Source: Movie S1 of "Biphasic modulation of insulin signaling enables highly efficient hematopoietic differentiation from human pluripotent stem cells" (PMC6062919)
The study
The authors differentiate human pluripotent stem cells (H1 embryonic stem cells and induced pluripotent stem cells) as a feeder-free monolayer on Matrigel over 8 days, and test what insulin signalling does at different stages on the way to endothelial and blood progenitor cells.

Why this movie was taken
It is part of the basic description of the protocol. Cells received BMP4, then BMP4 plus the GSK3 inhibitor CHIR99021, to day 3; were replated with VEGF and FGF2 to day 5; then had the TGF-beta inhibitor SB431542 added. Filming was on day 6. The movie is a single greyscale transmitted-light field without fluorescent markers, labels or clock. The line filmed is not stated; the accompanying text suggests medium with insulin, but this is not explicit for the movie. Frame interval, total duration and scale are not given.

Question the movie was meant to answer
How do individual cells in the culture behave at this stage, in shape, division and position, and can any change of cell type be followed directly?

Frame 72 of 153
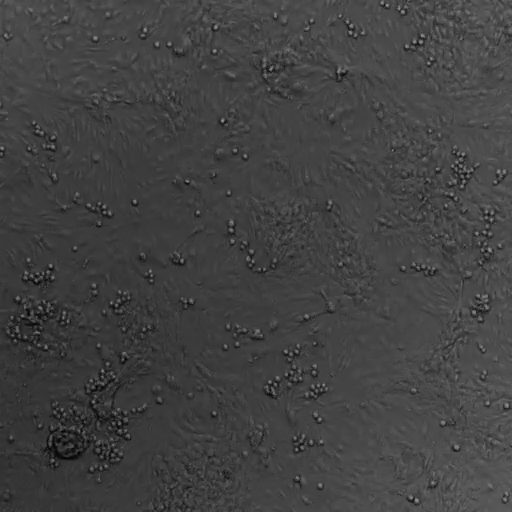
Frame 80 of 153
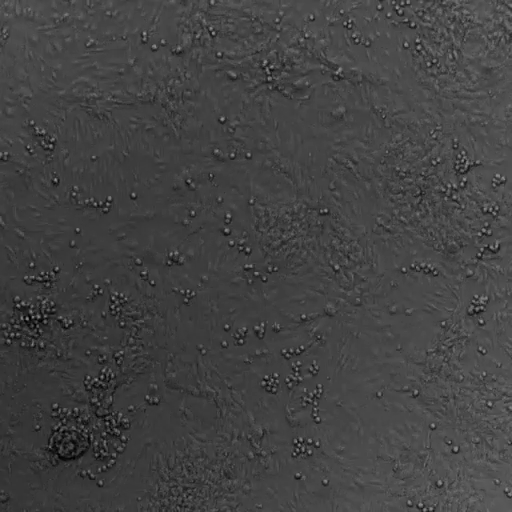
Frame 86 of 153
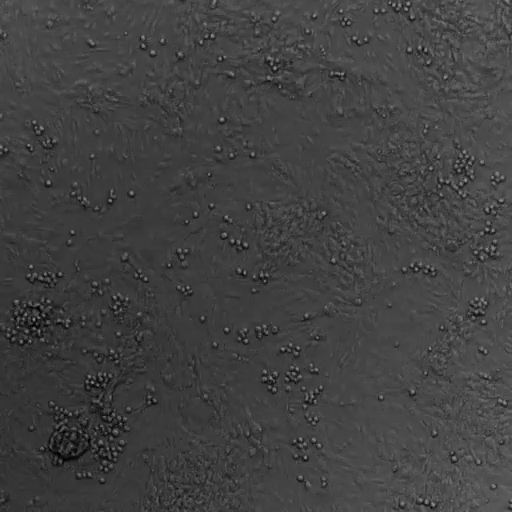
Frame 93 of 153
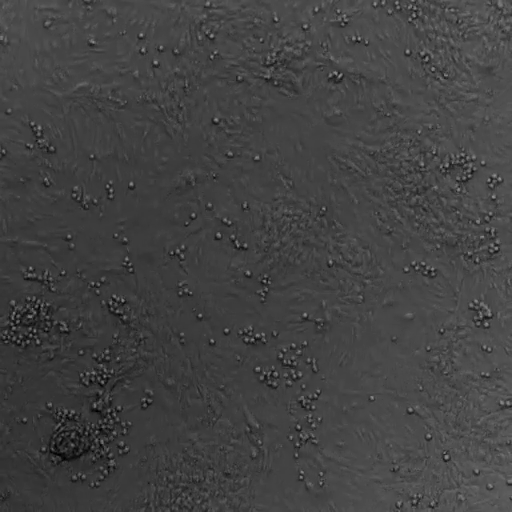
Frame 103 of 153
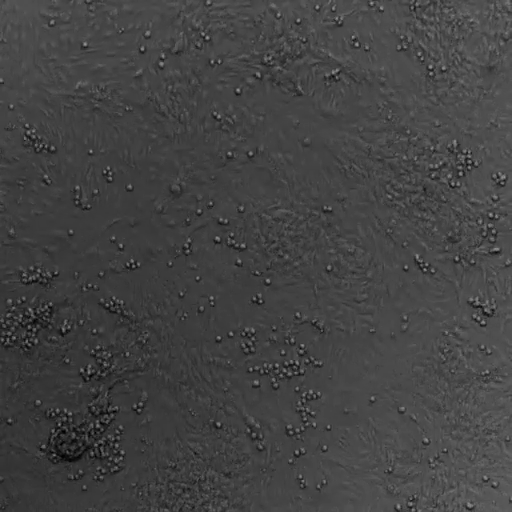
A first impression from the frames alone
One flat sheet cell contracts over many frames and is replaced at the same spot by a round cell that never divides or re-spreads. Seen: a slender, flat cell (frame 64) thickens to a refractile oval by frame 80 and is drawn to a tapering process at frame 86. It fades at frames 91-92, and a round cell lies at that spot from frame 93 with a thin thread to the sheet. That cell is still round and undivided at frame 153. The contraction takes about 25 frames, while sheet cells that rounded and split did so within a few frames. Slow contraction followed by lasting roundness is unlike those mitoses. Inference: this is the best candidate for endothelial-to-haematopoietic transition in the movie. The two-frame gap allows another cell to have arrived, and there is no marker.

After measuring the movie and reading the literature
A flat cell rounds up, perhaps becoming blood
In a human stem-cell culture making blood, one flat sheet cell slowly draws itself in and fades, and a round cell appears at the same spot and stays single to the end of the movie; this looks like a flat cell turning into a blood cell, but the view is broken for a frame and nothing marks the cell's type.

Blood cells form from a flat sheet by rounding up and letting go. Does this movie hold one sheet cell that can be followed through that change? The decisive tests, a marker and the original frames around 92, cannot be run.

What is seen is one cell. Near x 229, y 71 a slender flat cell at frame 64 becomes strongly refractile, shortening from mostly 11-14 px at frames 67-74 to 9-10 px at 79-80. It keeps a leftward tail to about 86, then shortens quickly to 5.4 px by 89. It fades at 90-91 and is absent at 92. A round spot appears at 93, 1 px from the last remnant, and lies 10 px away at 94, with a thin thread to the sheet for some frames. That round cell forms one 60-frame track, undivided to the end.

Mitosis looks different. In 3 of 3 clear divisions the cell rounded within about three frames and split two to five frames later. One pair of daughters stayed compact for ten frames or more, so slow spreading alone proves little.

Is it one cell? Probably, about 70%. An unrelated round cell would arrive there by chance with a local expectation of 0.016, though the movie-wide shuffled figure is 0.06. Against continuity, isolated bright cells vanished in only 3 of 1760 cell-frames, and none returned nearby in the next two frames. Jumps of 8-14 px are rare (0.2%). A faint body about 10 px away faded at 87-88 and could be another source.

Is it a change to blood? Untested. The shape sequence and thread fit, and day-8 floating cells of this culture carry blood and endothelial markers. But of three cells followed through rounding without a clear split, only this one stayed round: one vanished, and another, round for about 17 frames, turned granular. Staying round and undivided is therefore not specific. I put the blood-forming reading at about 42%, ahead of a second cell arriving (30%) and simple detachment or death (17%).

The authors made this movie to show the endothelial-to-haematopoietic transition. They describe cells that divided and acquired blood shape in 14-16 h, and Fig. 2c shows one cell becoming two. Figs S2 and S3 add no imaging. Flat-to-round conversion is established in mouse culture and in zebrafish, where a thin foot precedes release. This is a fair candidate for a known event. Its one fresh point, conversion without division during the film, rests on one unmarked cell.

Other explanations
1. A different round cell comes up at that spot while the contracted cell dies or dives. FOR: round cells vanish (214,412 just after frame 74) and pop out of the sheet (213,438 at ~112; 153,308 at ~122); ends followed by starts within 12 px are 29 of 242 against 14.7 shuffled, partly tracking breaks; a faint refractile body at (248,82) at frames 85-86, gone by 88, lies ~10 px from the new cell and could be its source. AGAINST: 1-px match, low local rate; that body was dim and irregular. About 30%.
2. Same cell, but detachment or death without blood fate. FOR: (346,88) stayed round ~17 frames undivided, then went granular. AGAINST: focal cell shows no blebbing or loss of brightness for 60 frames. About 17%.
3. A blood cell that had been lying flat re-rounds. Not excluded; about 8%.
4. Slow or delayed mitosis. FOR: bright area rises to 19-21 at 149-153. AGAINST: 60 undivided frames against 2-5 in 3 mitoses. About 2%.
5. Coding or focus artefact making the whole event. AGAINST: ordered change over 25 frames, neighbours visible at 92, blink test. About 1%.

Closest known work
Nearest: PMC4759586 (opened, passages): mouse ES-derived pre-blood cells imaged every 15 min for 3 days; flat-adherent to round-floating is called a landmark of blood formation and round cells are counted; SB431542, also used here, raises the number. Differs: mouse, sorted cells, population counts. PMC6062919 (source, opened): same movie read as EHT, with a dividing example. PMC6105311 (opened, passages): zebrafish aorta, flat to cup-shaped in 6.5 h on average (n=7), then 5.48 h to exit (n=66), with a transient thin membrane foot; some cells divide on the way. Same contraction and foot; differs in being in vivo with reporters. PMC6490701 (opened, passages): review, endothelial cells round up and pinch off, seen live. PMC7329542 (opened, passages): human PSC EHT needs cell-cycle progression; does not exclude division before filming. PMC6234921 (opened, passages): human ES haemogenic endothelium; no live single-cell sequence in them. Left as new: only one unmarked, undivided example in this human monolayer.

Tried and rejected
(90,43) was rejected as the site: a round cell is already there at frame 58. Footprint by absolute contrast was unstable on the contracted cell (23-76 px between frames) and is unused; it cannot test whether volume is conserved. Automatic search gave 38 candidate onsets, mostly round cells moving between clusters, so no frequency is claimed. (177,57): its bright spot breaks up and leaves no lasting round cell; (131,93) brightens within granular material. The figure file was not available to scripts, so Fig. 2c could not be matched to frames or used as a clock. An earlier estimate of 85% for same-cell continuity was lowered to 70% after the blink test and the second faint body.

